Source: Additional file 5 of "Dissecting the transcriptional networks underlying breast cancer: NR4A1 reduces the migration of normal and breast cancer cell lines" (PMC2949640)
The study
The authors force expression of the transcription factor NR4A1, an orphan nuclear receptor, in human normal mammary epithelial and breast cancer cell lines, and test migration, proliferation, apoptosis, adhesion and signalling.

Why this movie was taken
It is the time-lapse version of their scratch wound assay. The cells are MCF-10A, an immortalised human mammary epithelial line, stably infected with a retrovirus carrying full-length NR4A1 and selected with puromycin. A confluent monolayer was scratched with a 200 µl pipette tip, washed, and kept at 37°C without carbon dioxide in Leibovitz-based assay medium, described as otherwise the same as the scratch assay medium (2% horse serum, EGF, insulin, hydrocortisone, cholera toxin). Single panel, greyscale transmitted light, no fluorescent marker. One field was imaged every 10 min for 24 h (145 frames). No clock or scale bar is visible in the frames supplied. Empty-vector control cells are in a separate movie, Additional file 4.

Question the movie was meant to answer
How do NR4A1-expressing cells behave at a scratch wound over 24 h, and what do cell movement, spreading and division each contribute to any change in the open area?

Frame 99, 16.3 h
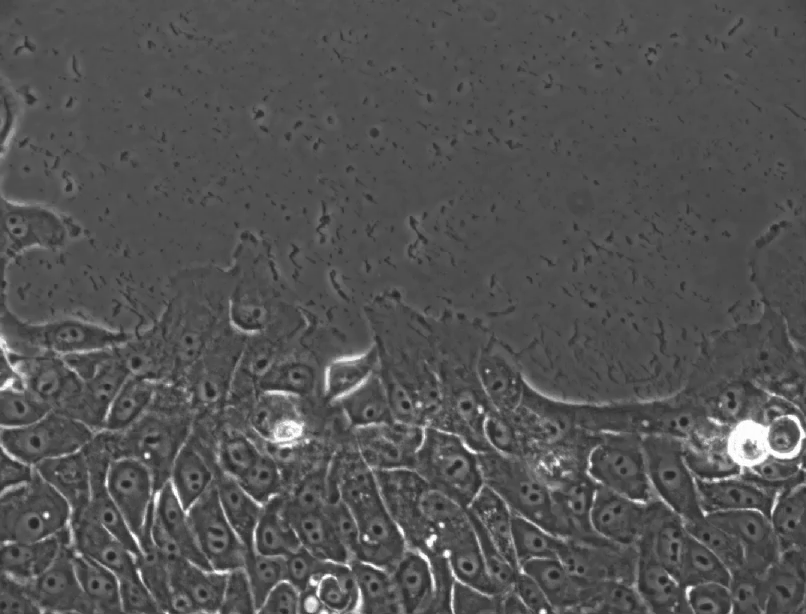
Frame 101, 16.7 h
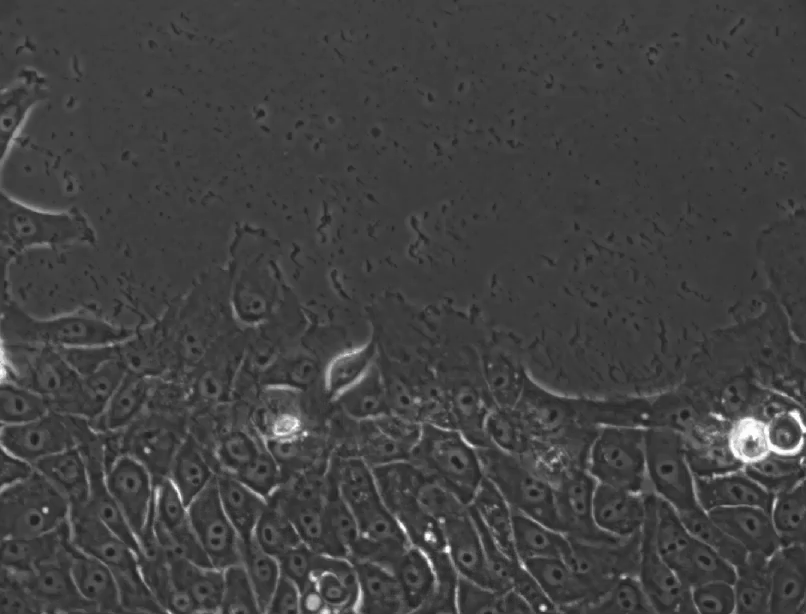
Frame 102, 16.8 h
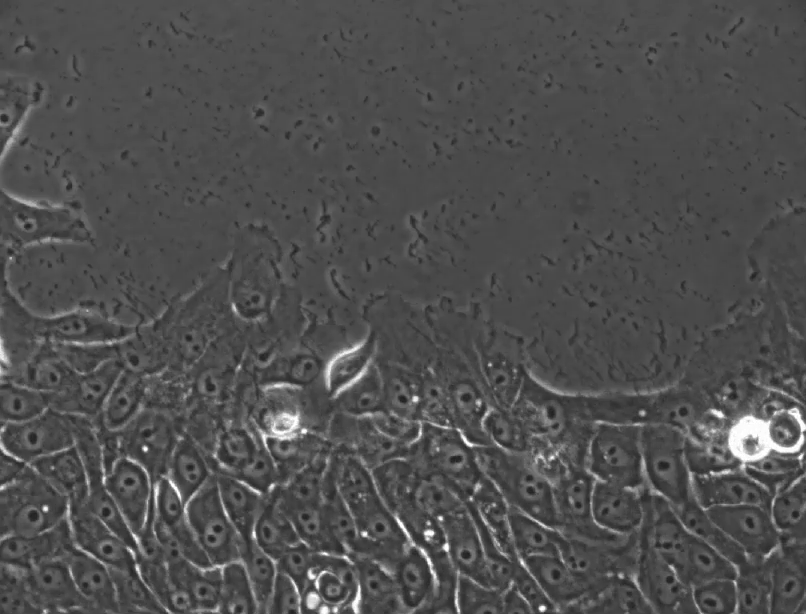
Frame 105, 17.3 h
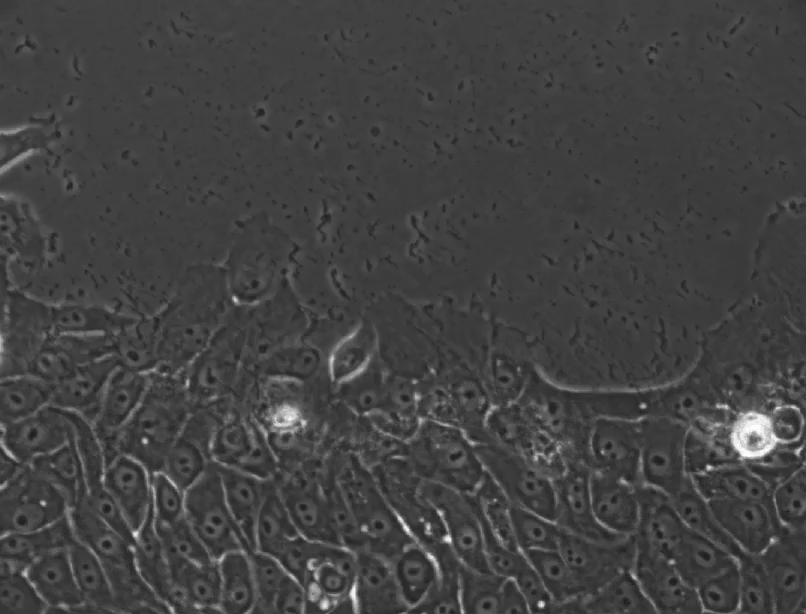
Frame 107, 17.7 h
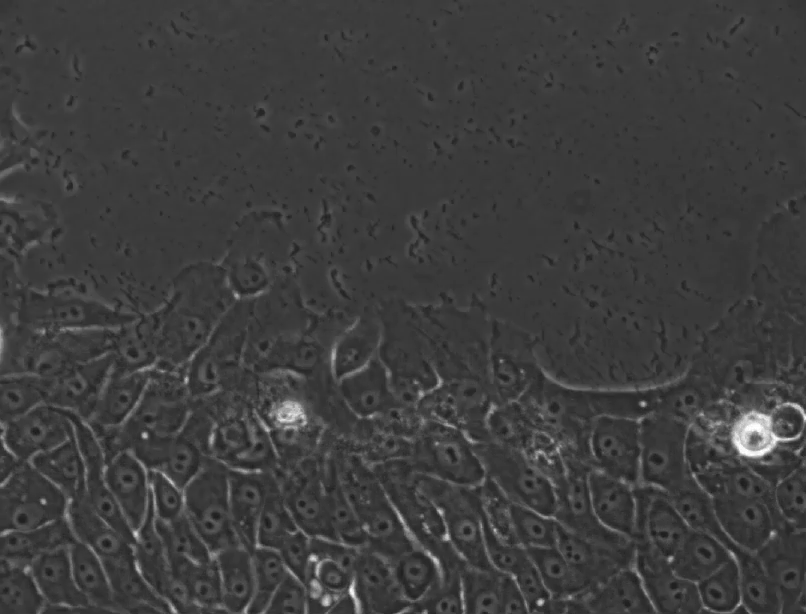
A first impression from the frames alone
Followers change from elongated, streaming shapes to a compact cobblestone as the left lobe stalls. Frames show: at about 16-20 h many followers are narrow and aligned toward the front; by 22.5-24 h the rear left region holds rounder polygonal cells with strong continuous bright borders. Over the same period the lobe's leading nucleus gains almost nothing, and several rear cells divide. Inference: this resembles re-jamming, with less pull reaching the rear, tighter junctions and higher density. Newly arriving rear cells could also simply differ in shape. The notes track nuclei but do not describe this change in tissue state.

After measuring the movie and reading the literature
Cells behind wound edge slow without overall rounding
In one movie the sheet behind a stalling wound-edge lobe slows down, but when the same cells are followed about as many become longer as become rounder and the tracked patch does not shrink, so the reported switch to a compact cobblestone is not borne out.

The first reader saw narrow, streaming followers turn into a compact cobblestone as the left lobe stalled, and suggested re-jamming. What could not be settled comes first: cell shape was not measured in the empty-vector movie, division has no validated test, and the shape method recovers only about 64% of an imposed shortening, so a mean rounding below roughly 15% would be missed.

Two parts hold. The lobe's leading nucleus, one cell, advances 62 px in frames 97-121 and about 7 px afterwards. Rear-left nuclei slow from 8.9 to 3.4 px/h and then partly recover to 5.3. The slowing starts while the lobe is still advancing, so a stall that cuts off pull on the rear is not shown by the timing. Some lower-left outlines also become fuller.

The shape change does not hold as a general one. The same nuclei were backtracked from frame 145 to 97 and their cells segmented. Between early and late frames, 6 of 14 interior cells, 9 of 19 left cells including those at the margin, and 10 of 22 cells never touching the frame edge became rounder. The left-cell aspect ratio changed by a factor of 0.98, interval 0.89-1.08. The lower-left pair that most resembles cobblestone did not measure as rounder. Several single cells did round, especially I; others, such as M, lengthened.

Two measures that need no cell outlines agree. Border alignment on the left climbs from 0.15 to 0.28 and stays. The left patch of nuclei grows 1.15-fold, then holds at 1.01±0.04. Against this, rows just behind the lobe lean toward rounding (5 of 8 cells) and smaller area (0.93±0.08), though neither is distinguishable from no change.

Brighter borders are partly imaging: frames near 15-17 h are darker and less sharp, and left and right vary together, r=0.87. The left nevertheless gains 6-14% relative to the right. Thickness or junction changes could do that; phase contrast cannot say which. A cell near x 265 may divide around frames 137-143.

In the empty-vector movie alignment rises slightly as the sheet slows, so the reported sequence does not repeat there on that measure. With one field per condition, nothing can be said about NR4A1.

The passages read do not discuss follower shape, and Figure 3 plots distance only. Front-cell elongation with rounder, slower cells behind is known in MDCK (PMC7591531); density-linked slowing is known (PMC5990758). Judgement: slowing is real, a few cells round up, and the general elongated-to-cobblestone switch and re-jamming are not supported.

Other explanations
Re-jamming (rounder, denser, slower): needs falling AR, falling alignment, shrinking patch. Speed fell, but the other three did not; slowing also began before the lobe stopped. About 5%.
Local rounding confined to the rows behind the lobe: 5/8 rounder, area 0.93±0.08; too few cells. About 20%.
Junction or thickness change at left borders without shape change: supported by left/right ratio and border length; left and right nevertheless rise and fall together (r=0.87), and halo depends on thickness; no junction marker. About 25%, can coexist with the main explanation.
New cells entering: most labelled end cells backtrack into the frame at 97, but the bottom rows (y over about 560 at the end) include newcomers; the fixed-window AR moved 1.47 to 1.54, not down. About 10%.
Focus or illumination as the sole cause: explains the shared dip, not the left/right difference. About 15%.
Division-driven crowding: not excluded by a validated test (see tried and rejected), but area did not fall. About 5%.

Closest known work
PMC7591531 (opened, passages): after barrier removal MDCK front cells elongate and speed up; cells far behind are slower, rounder, nearer jamming. Same: shape and speed of a wounded sheet. Differs: spatial gradient measured with tractions; no lobe stall followed by re-rounding of the same cells.
PMC5990758 (opened, passages): velocity falls with density; divisions add to jamming. Differs: here slowing without measurable shrinkage of the tracked patch.
PMC9820126 (opened, passages): MCF10A junctions are less tight at the wound edge than behind it. Same line; differs: no time course of followers.
PMC7404176, PMC9577106: abstracts only, not opened.
Left as new: nothing established. Slowing with retained alignment in one field is a lead only.

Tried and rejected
Seeded watershed failed on several cells; replaced by geodesic assignment, still noisy per cell (a: 1.07 to 2.30 in 8 frames), so averages only. Plain AR under a vertical warp was insensitive; oriented measure used. A check angles were axis-swapped by the library; corrected in a check. The background alignment peak in a check vanished with percentile thresholding. Division test: no pair of late nuclei converged to within 18 px back to frame 97, but this flow-based test had no known division as positive control, so it does not show that none occurred; one cell near x 265 rounds at about frames 137-143 and may be dividing, which also disturbs the outline of neighbour o. My earlier statement that cell g becomes rounder was by eye; its measured change is +0.04 and is withdrawn. Pairs d and e look like cobblestone but measure +0.15 and +0.03, not rounder.

